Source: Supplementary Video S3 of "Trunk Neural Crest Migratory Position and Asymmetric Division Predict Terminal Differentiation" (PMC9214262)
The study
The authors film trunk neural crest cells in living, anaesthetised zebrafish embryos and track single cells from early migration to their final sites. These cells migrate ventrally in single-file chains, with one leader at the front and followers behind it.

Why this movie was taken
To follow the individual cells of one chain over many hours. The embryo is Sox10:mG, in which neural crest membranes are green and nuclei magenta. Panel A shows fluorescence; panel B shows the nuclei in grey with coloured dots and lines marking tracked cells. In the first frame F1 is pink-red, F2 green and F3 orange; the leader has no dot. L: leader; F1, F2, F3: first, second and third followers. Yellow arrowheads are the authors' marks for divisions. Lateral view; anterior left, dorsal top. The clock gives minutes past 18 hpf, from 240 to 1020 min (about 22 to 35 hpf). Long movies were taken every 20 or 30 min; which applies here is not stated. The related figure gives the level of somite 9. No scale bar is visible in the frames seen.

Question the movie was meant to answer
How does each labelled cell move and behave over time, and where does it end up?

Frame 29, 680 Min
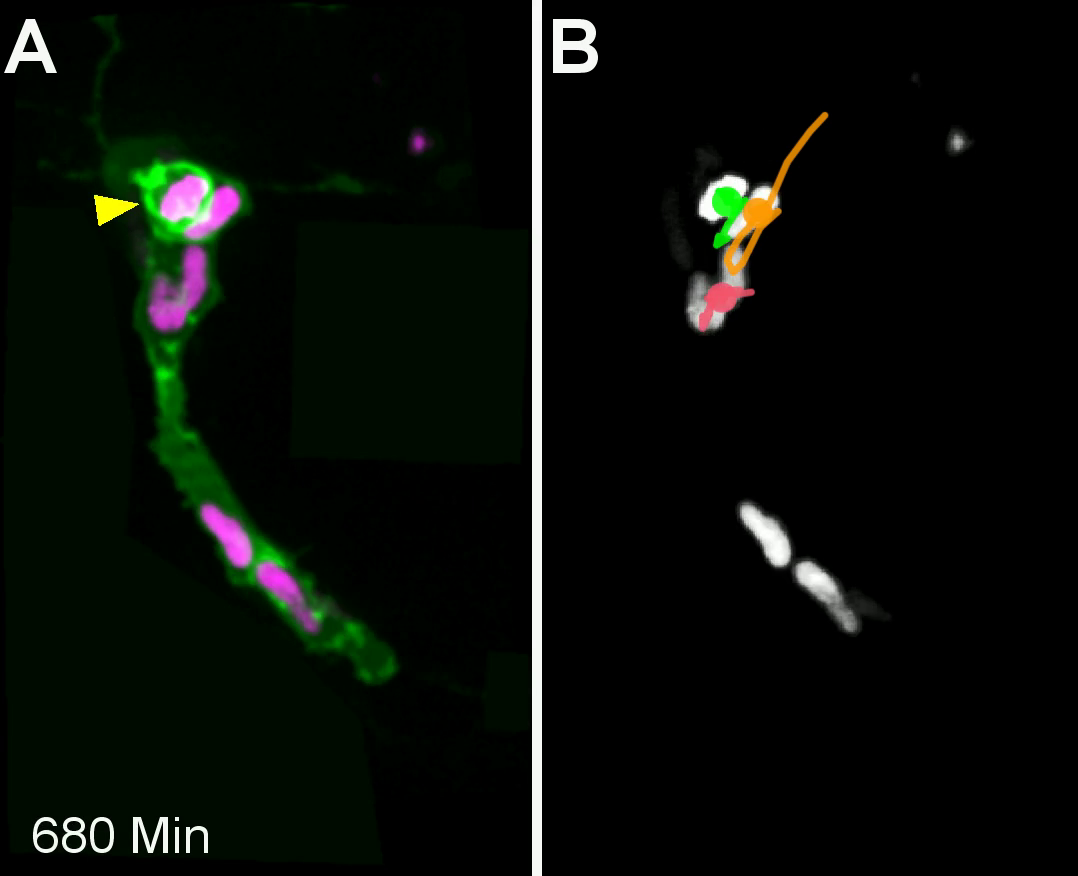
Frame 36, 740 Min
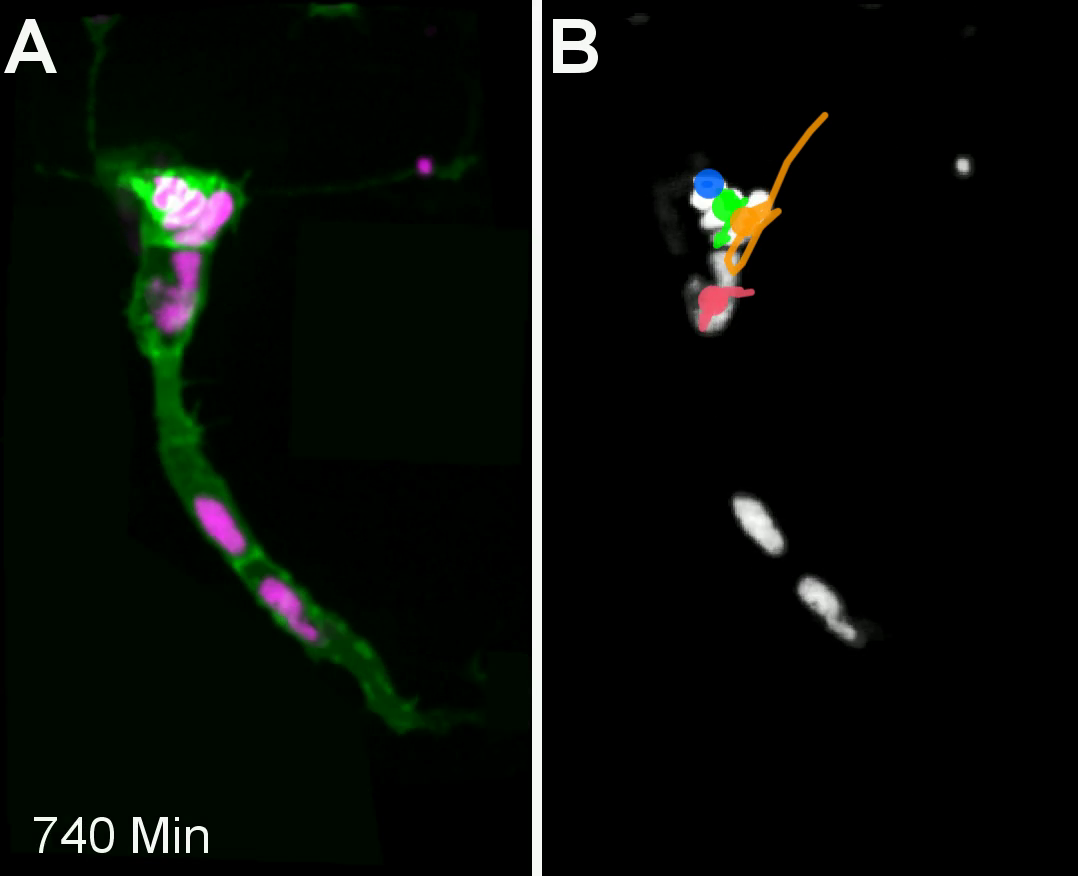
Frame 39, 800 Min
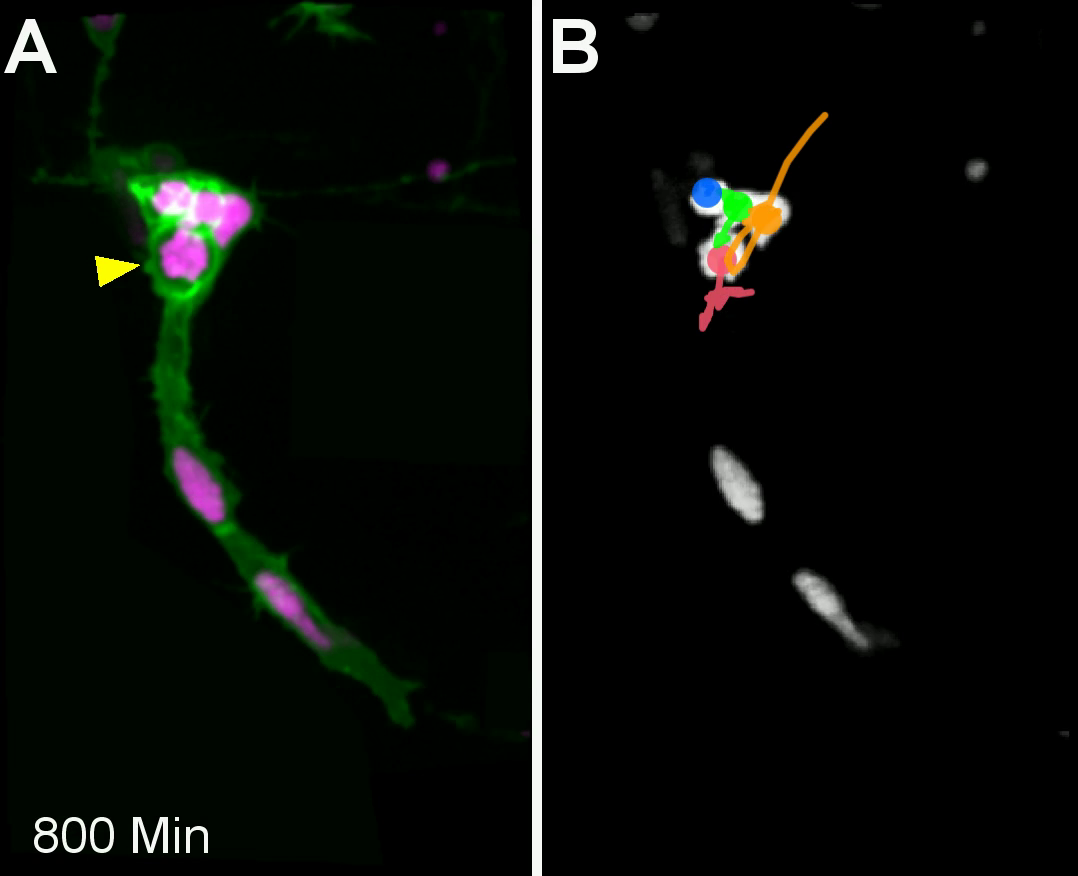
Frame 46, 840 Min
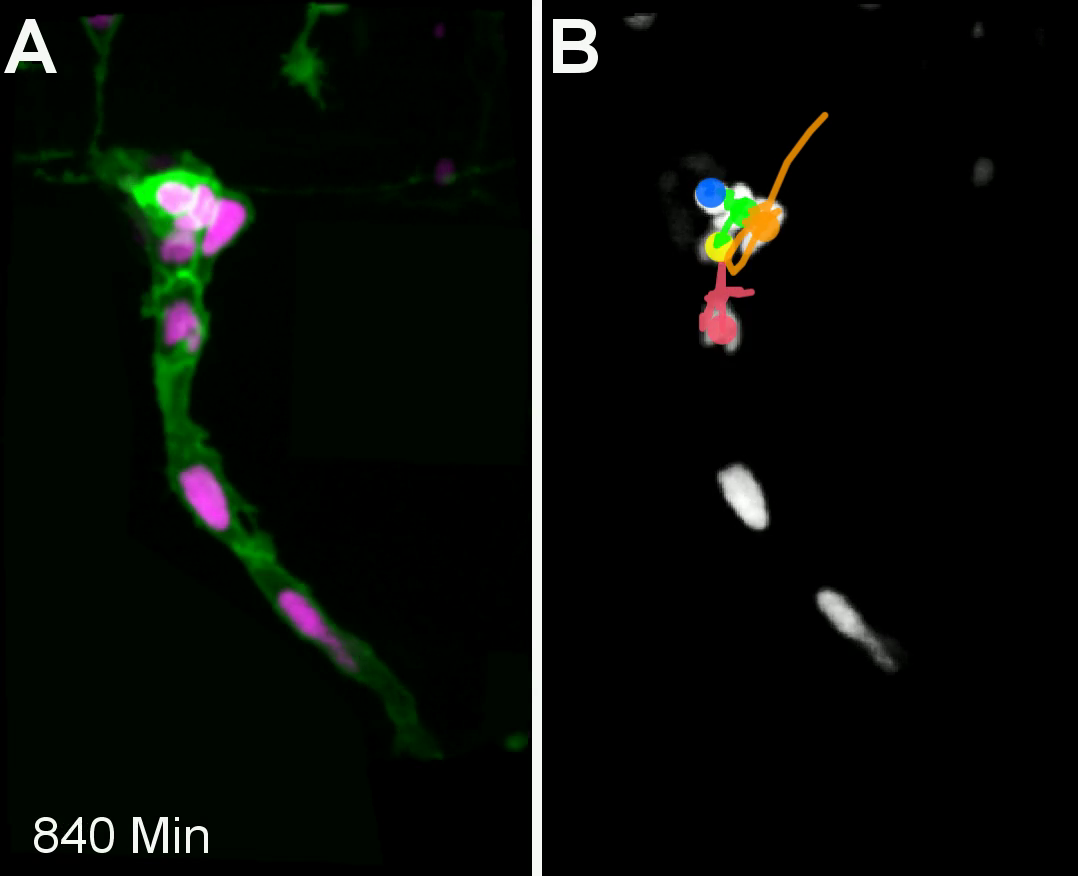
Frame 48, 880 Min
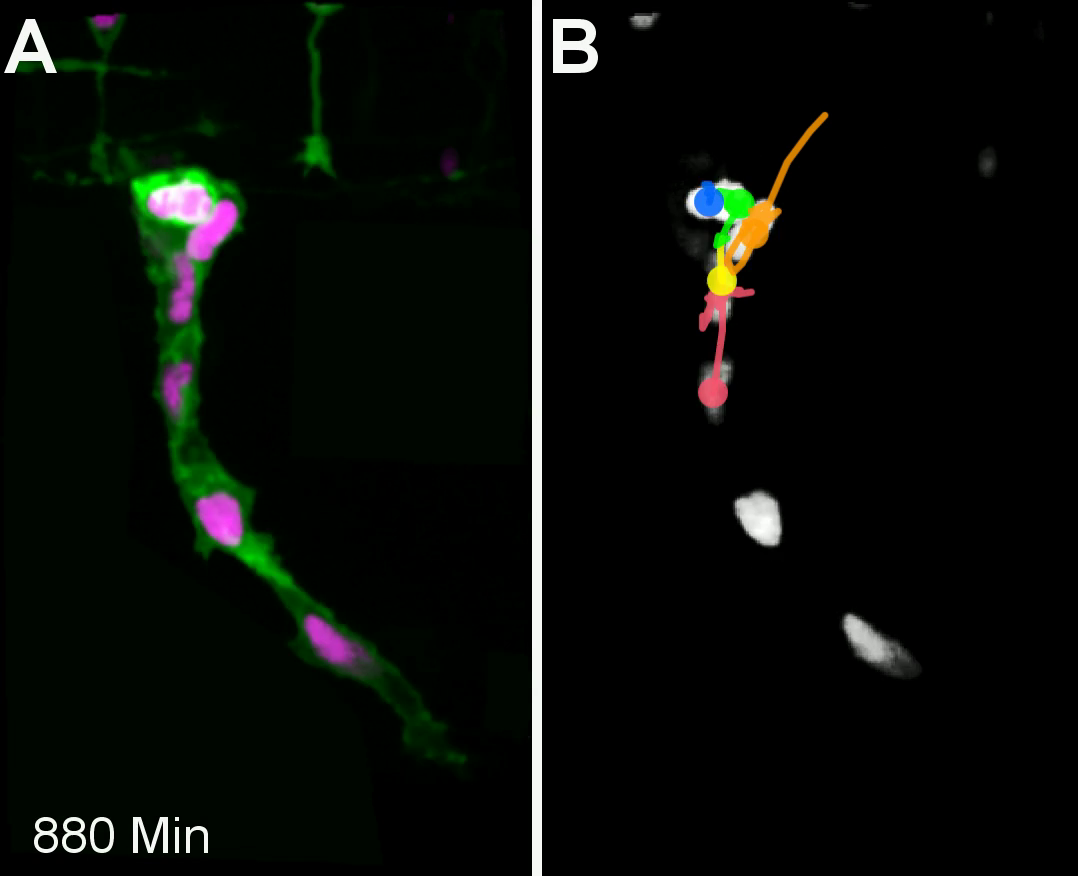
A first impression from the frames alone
F1 backs up to the dorsal cluster to divide, and one daughter then returns to the stalk. Seen: F1's nucleus shifts dorsally from 740 to 780 min and lies against the F2/F3 cluster. It is condensed at 800 and separated along the path by 820. The ventral daughter is back near the mother's lowest level by 840. F2 also divided in this cluster, so both follower mitoses happen in nearly the same place. Known: trunk crest cells slow or stall before dividing (PMC4893160); moving backward is more than a stall. Inference: a directed dorsal return before mitosis (loosely like interkinetic nuclear movement), or loss of ventral grip letting a stretched cell recoil. The daughters' different outcomes could reflect unequal contacts.

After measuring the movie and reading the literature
Chain cell rounds up backward before dividing
Before dividing, one stretched neural crest cell pulled in its lower end and rounded up against the cells above it, about 5 to 6 micrometres back from where it had been, and after division its lower daughter moved down again.

First, what cannot be shown here: no adhesion or tension was measured, sampling is every 20 minutes, and the claim rests on one follower. Two of eight scorable mitoses across the movies show a clear retreat, one is unclear and five show none evident.

F1's retreat itself is real. Its nucleus held position for 100 minutes, then its centre rose about 41 pixels (roughly 6 um on an estimated scale) between 740 and 780 min, and it condensed there by 800. The ganglion-forming cluster, a distant speck and the leader's distal daughter did not rise, so this is not drift. By 840 the ventral daughter overlapped the mother's former lowest level, and by 880 it lay beyond it.

The shape of the move matters. From 680 min F1's long bent nucleus already reached the cluster. By 800 its lower edge had risen 51 pixels and its upper edge 13, and the ventral cell body withdrew too. The cell pulled in its lower half more than it walked back. In Video 1 the leader's proximal daughter did the same, 46 against 6 pixels. Three interphase back-moves that I measured did not show this one-sided collapse.

Several measurements go against a special pre-mitotic return. The main leader and Video 1's distal daughter rounded without moving back, and F2 showed no retreat. F3's marker rose 59 pixels over 160 minutes with no division seen. The undivided cell below F1 rose 38 pixels alongside it. Over 60 minutes such moves equal F1's; over 40 minutes none of 87 overlapping windows did. The two follower mitoses were a mitotic figure's width apart, not in the same place.

I favour, for F1, rounding toward the dorsal end followed by re-spreading (about 65%). Coincidental back-and-forth (22%) and chain shortening (8%) remain. That the dorsal end is better anchored is inferred from HeLa cells, which in mitosis lose matrix adhesion and gain cell-cell adhesion.

The source paper draws F1's track, but its chosen frames skip the retreat and the text does not mention it (Figs 2-4). It reports dorsal retraction of the leader's proximal daughter after division. The nearest earlier work reports stalling before division and regained speed after (PMC4893160); follower divisions are known to be dorsal (PMC9129880). What is left as new is small: in two cells the pause included a one-sided backward withdrawal. A link to the daughters' fates is untested.

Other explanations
1. Ordinary back-and-forth that coincided with mitosis, alone or added to rounding: ~22%. For: F3's marker rose 271 > 212 px (59 px, ~9 um) over 520-680 min with no division seen to 1020; undivided LP rose 19 px in one step (600-620) and 26 px in another (740-760), against F1's 19 and 22; in Video 1 a non-dividing daughter went 474 > 423 px over 2580-2700, more than LP's pre-mitotic 21 px in 60 min. Against: F1 was steady for 100 min before; no other 40-min window of 87 reached 41 px; the interphase back-moves measured lack the one-sided collapse.
2. Chain-wide shortening or pulling, with F1's mitosis incidental: ~8%. For: LP rises at the same time. Against: LD does not. LP may instead fill the space F1 left; 20-min sampling cannot order them.
3. Directed, interkinetic-like dorsal return before mitosis: ~4%. Against: F1's dorsal end was already at the cluster from 680 min; main leader, F2 and Video 1 LD did not return. Not excluded for F1 itself.
4. Drift, splice or tracking-dot error: ~1%. Argued against by three references and direct nuclear segmentation.

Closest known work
Nearest: PMC4893160 (opened at passages): trunk crest cells stall before division and regain speed after cytokinesis; dividing followers cover less distance and are often overtaken (19/30). Same: arrest around mitosis, then resumption. Left as new: in F1, and in LP of Video 1, the arrest includes a backward, one-sided withdrawal.
PMC9129880 (opened at passages): 85% of followers divide in the premigratory area or dorsal-most somite. Same: dorsal division site. Differs: position, not pre-mitotic movement.
PMC9214262 (source, opened): rear-placed leader division plane and dorsal retraction of the proximal daughter after division. Differs: F1's retreat precedes division.
PMC10104879 (opened at passages): mitotic HeLa cells lose matrix adhesion and gain cell-cell adhesion. Same: a possible mechanism. Differs: cultured cells, not crest.
PMC7614879 (search opening only): retraction fibres as memory of interphase shape.
PMC5931692 (search opening only): interkinetic movement; superficial likeness.

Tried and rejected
Drift and splice: argued against with three references and frame differences. Coloured dots: pink dot hidden at 780-800, so nuclear segmentation was used. Dorsal edge 213 px at 720 min is a watershed leak along F3, discarded. 'Same place' for the two follower mitoses: rejected, ~56 px apart. General pre-mitotic retreat: rejected, 5 of 8 show none evident (main L, main F2, Video 1 LD, Video 4A follower, Video 4B follower; the last two judged by eye or with unsettled drift). Video 4A leader: 300 > 252 px over 160 min in a shifting frame, ~40 px nearer the follower nucleus; suggestive only. Video 1 stalk follower and first leader are already mitotic in frame 1, not scorable. Green kymograph too diffuse to time the junction. Base-rate windows overlap and the F3 series comes from the authors' dots, so no p value is given. Literature searches found no report of pre-mitotic backward movement in trunk crest; they cover titles and abstracts only.

